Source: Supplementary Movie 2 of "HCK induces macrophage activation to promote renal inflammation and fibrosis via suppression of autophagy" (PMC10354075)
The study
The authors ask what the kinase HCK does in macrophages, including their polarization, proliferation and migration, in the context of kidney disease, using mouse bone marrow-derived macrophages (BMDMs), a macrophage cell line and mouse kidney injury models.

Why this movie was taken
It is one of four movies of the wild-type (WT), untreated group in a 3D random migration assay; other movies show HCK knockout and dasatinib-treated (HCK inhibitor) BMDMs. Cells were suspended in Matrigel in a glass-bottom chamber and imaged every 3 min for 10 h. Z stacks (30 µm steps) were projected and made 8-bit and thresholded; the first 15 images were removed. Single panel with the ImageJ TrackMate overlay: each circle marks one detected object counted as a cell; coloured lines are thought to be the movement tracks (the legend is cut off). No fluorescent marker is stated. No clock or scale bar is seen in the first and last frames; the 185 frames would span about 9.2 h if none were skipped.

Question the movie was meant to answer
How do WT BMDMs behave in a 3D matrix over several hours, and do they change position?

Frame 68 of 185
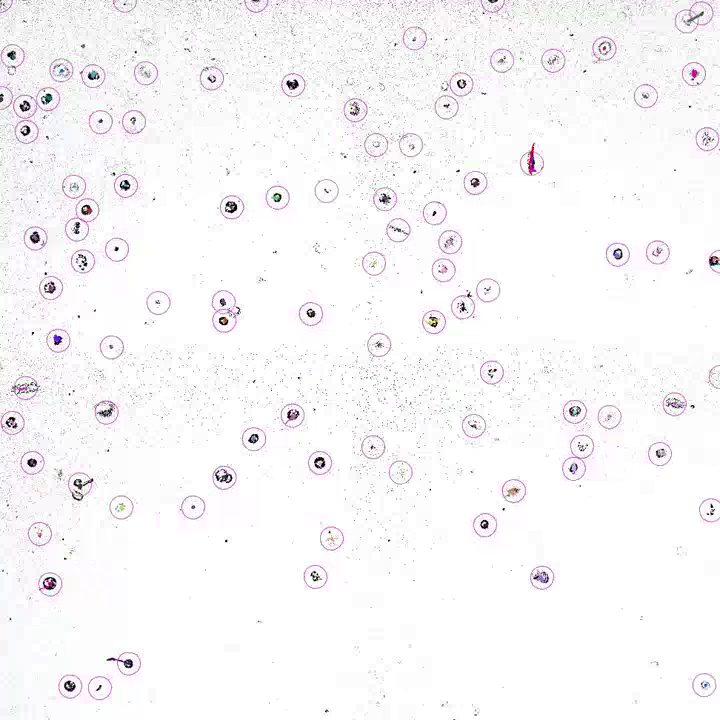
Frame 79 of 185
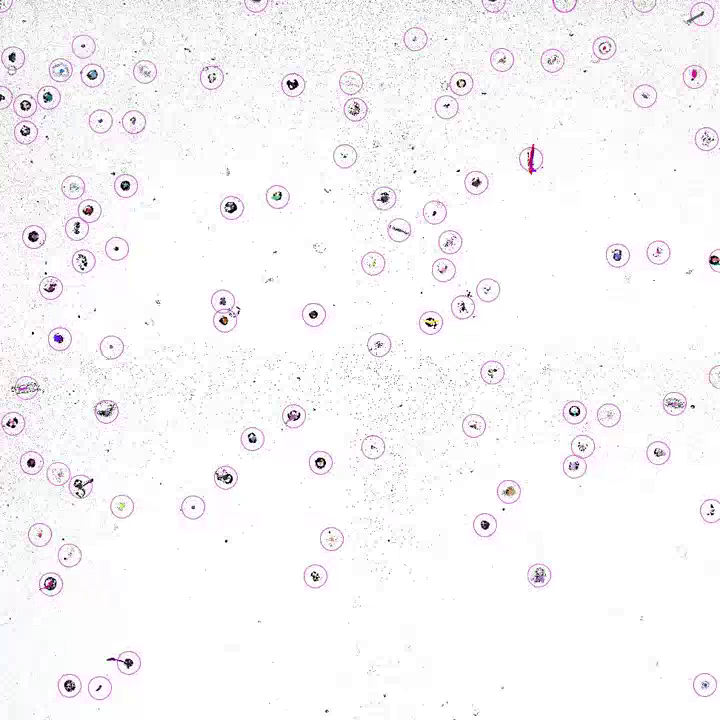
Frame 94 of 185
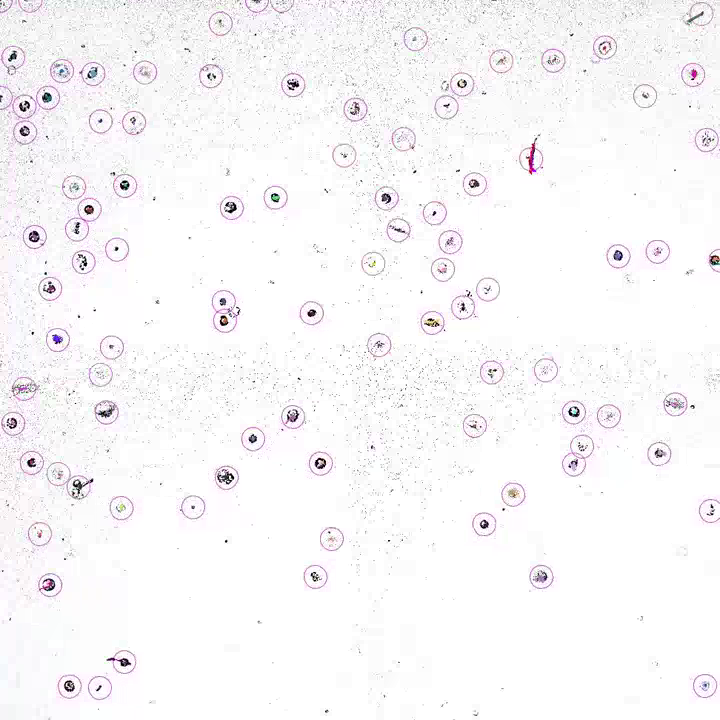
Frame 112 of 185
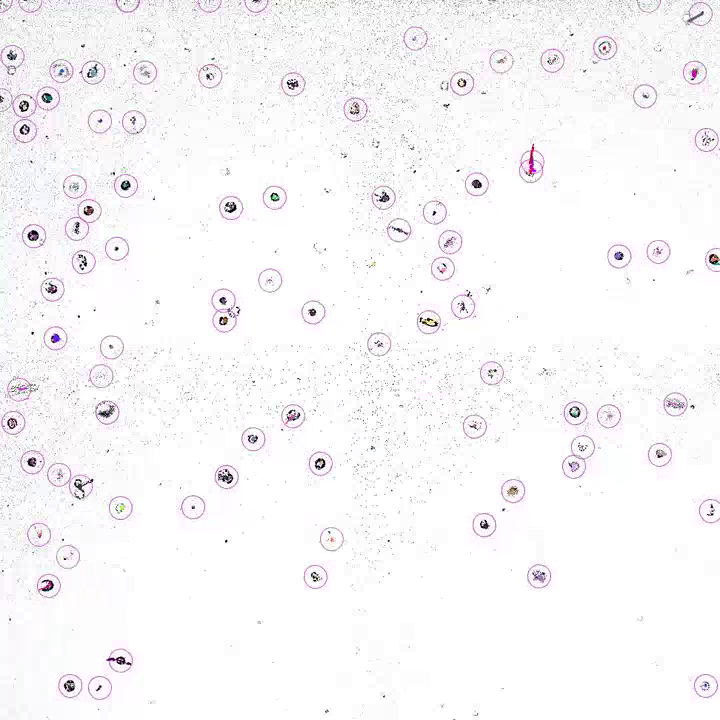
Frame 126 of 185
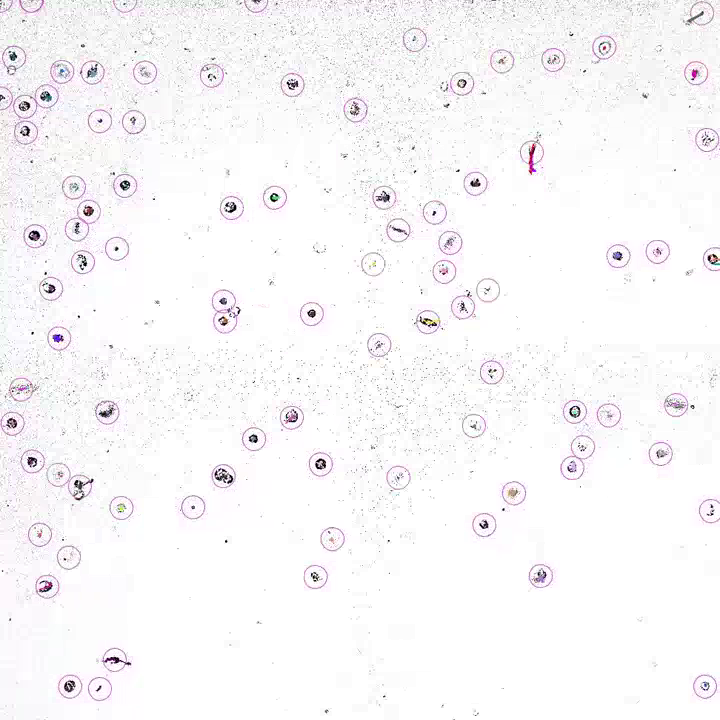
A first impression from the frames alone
One macrophage shuttles repeatedly along a single line, with three withdrawals spaced by roughly one and a half to two hours. Seen: the cell stays near the foot of its line for about three hours, then extends and climbs along the same axis again and again. It falls back near frames 109-112, 142-148 and 182-185, and later cycles start from a more advanced position. Its polarity axis survives each retraction, which plain random migration would not predict. Inference: a natural or self-made channel may guide it. Alternatively, a lasting internal polarity may combine with cycles of front adhesion, failure and contraction. Three cycles in one cell do not establish a rhythm.

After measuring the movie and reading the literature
A macrophage goes back and forth along one line
One mouse macrophage in a gel stretched out along a line, pulled back and stretched out again along almost the same line, reaching a little further each time; similar to-and-fro cells appear in sister movies, and the cause was not tested.

What cannot be said comes first. Whether the gel, an internal axis or movement in depth causes this behaviour is untested: the raw z stacks, gel images and a random-reversal comparison are missing. The repeat cells do not clearly share the growing range that would favour matrix memory.

What is seen is firm for one cell. Its detection circle, found in every frame, rises and falls along one line, and the dark body moves with it. There are five outer turning points, each further than the last (y 164, 159, 154, 147, 144 px, from 171). Three large withdrawals start near frames 109, 138-140 and 180, about 1.5 and 2.0 h apart, and cover about 20, 17 and at least 8 px; the last is unfinished. Two small excursions came earlier. Drift is below 0.8 px and no frames repeat.

The first reader's wording needs two corrections. The first large withdrawal ends slightly below the start, so later cycles do not simply begin further on. And polarity is not plainly kept: the cell is compact and faint at f113-119 and extended at both ends at f143-157. The axis is kept, at about 79-81°, then 73-77° and 71-76°. Two circles at f110-112 make that fall of the circle partly a detection switch.

To-and-fro motion was found in 3 of 5 other movies opened, one cell in each WT movie. The Movie 4 cell runs about 55 px of a narrow line and back. The Movie 1 cell has six reversals, then settles at one end. The rounded Movie 3 cell moves between two near-fixed positions with four reversals. In HCK-knockout Movie 5 an object swings many times over a near-constant range, but a second object at one end makes it ambiguous. The dasatinib candidate was not resolved. Nothing follows about HCK.

A matrix made easier to re-enter by the cell's own excursions is the leading inference (about 40%), barely ahead of an internal axis with cycles of protrusion and contraction (about 35%).

The source paper plots velocity only (Fig. 3F; text; supplements). The nearest known work is the expanding oscillation of MDCK cells on printed lines, shown there to depend on their own footprints; 3D back-and-forth cells are also known. What is left as new is one macrophage example in an unpatterned gel.

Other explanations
1. Lasting internal axis with front-rear competition or cyclic adhesion failure and contraction, without matrix memory: about 35%. For: bipolar phase at f143-157; oscillating opposed protrusions are known in melanoma cells; no growth in the repeat cells. Against: the axis is re-used after a compact phase.
2. Pre-existing groove, flaw or fibre in the gel: about 15%. For: straight line; fixed range in other shuttlers. Against: the outer end keeps moving; no structure is visible, but this imaging would not show one.
3. Movement in z, projection effect, or two cells alternately detected: about 10%. For: two circles at f110-112 and a faint body at f113-117; 30 µm z steps. Against: a continuous dark band moves with tip, body and circle. Needs raw stacks.
4. Stage drift or repeated frames: excluded.
Figures are judgements, not computed.

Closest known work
PMC8257581 (opened), the nearest: single MDCK cells on printed fibronectin lines oscillate, and their turning points slowly move apart because they reverse at the edge of their own footprint. Same: linear to-and-fro with a growing outer end. Differs: epithelial cells on imposed lines, and tested with conditioned substrates. Left as new: one example in a macrophage in an unpatterned 3D gel, mechanism untested.
PMC9395190 (opened): some cells in 3D cell-derived matrix move back and forth about a constant central position; cytoplasts oscillate with about 36 min persistence. Differs: cell type, faster, no growing end.
PMC5436877 (opened): melanoma cells on post arrays oscillate between competing ends. Differs: guided surface.
PMC3578809 (opened): CX3CR1-positive bone marrow cells tunnel in Matrigel. Differs: no repeated passages of one cell in the passages read.
PMC4594015 (opened): review of macrophage 3D migration, Hck and podosomes. Differs: no shuttling in the passages read.
PMC12264731 (abstract only): persistent directional macrophage migration under 2D confinement; contrasting.

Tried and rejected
Drift, repeated or spliced frames: rejected. Two alternating cells in the main movie: disfavoured, not excluded. Fixed rhythm: not supported (two gaps, 1.5 and 2.0 h). Steady advance of the inner turning points: came out against. Growing range as a general feature: not supported by the repeat cells. Automatic reversal counts split the main cell at f110-112 and undercount it (2 of its reversals); only the top nine tracks per movie were listed, so no frequency is claimed. KO object at (420,92), 8 and 7 reversals in two track pieces: not counted, because a second small object sits at one end. Dasatinib candidate at (143,261), 3 reversals: not counted, jumpy detection and not viewed in stills. Dependence on HCK: not tested.

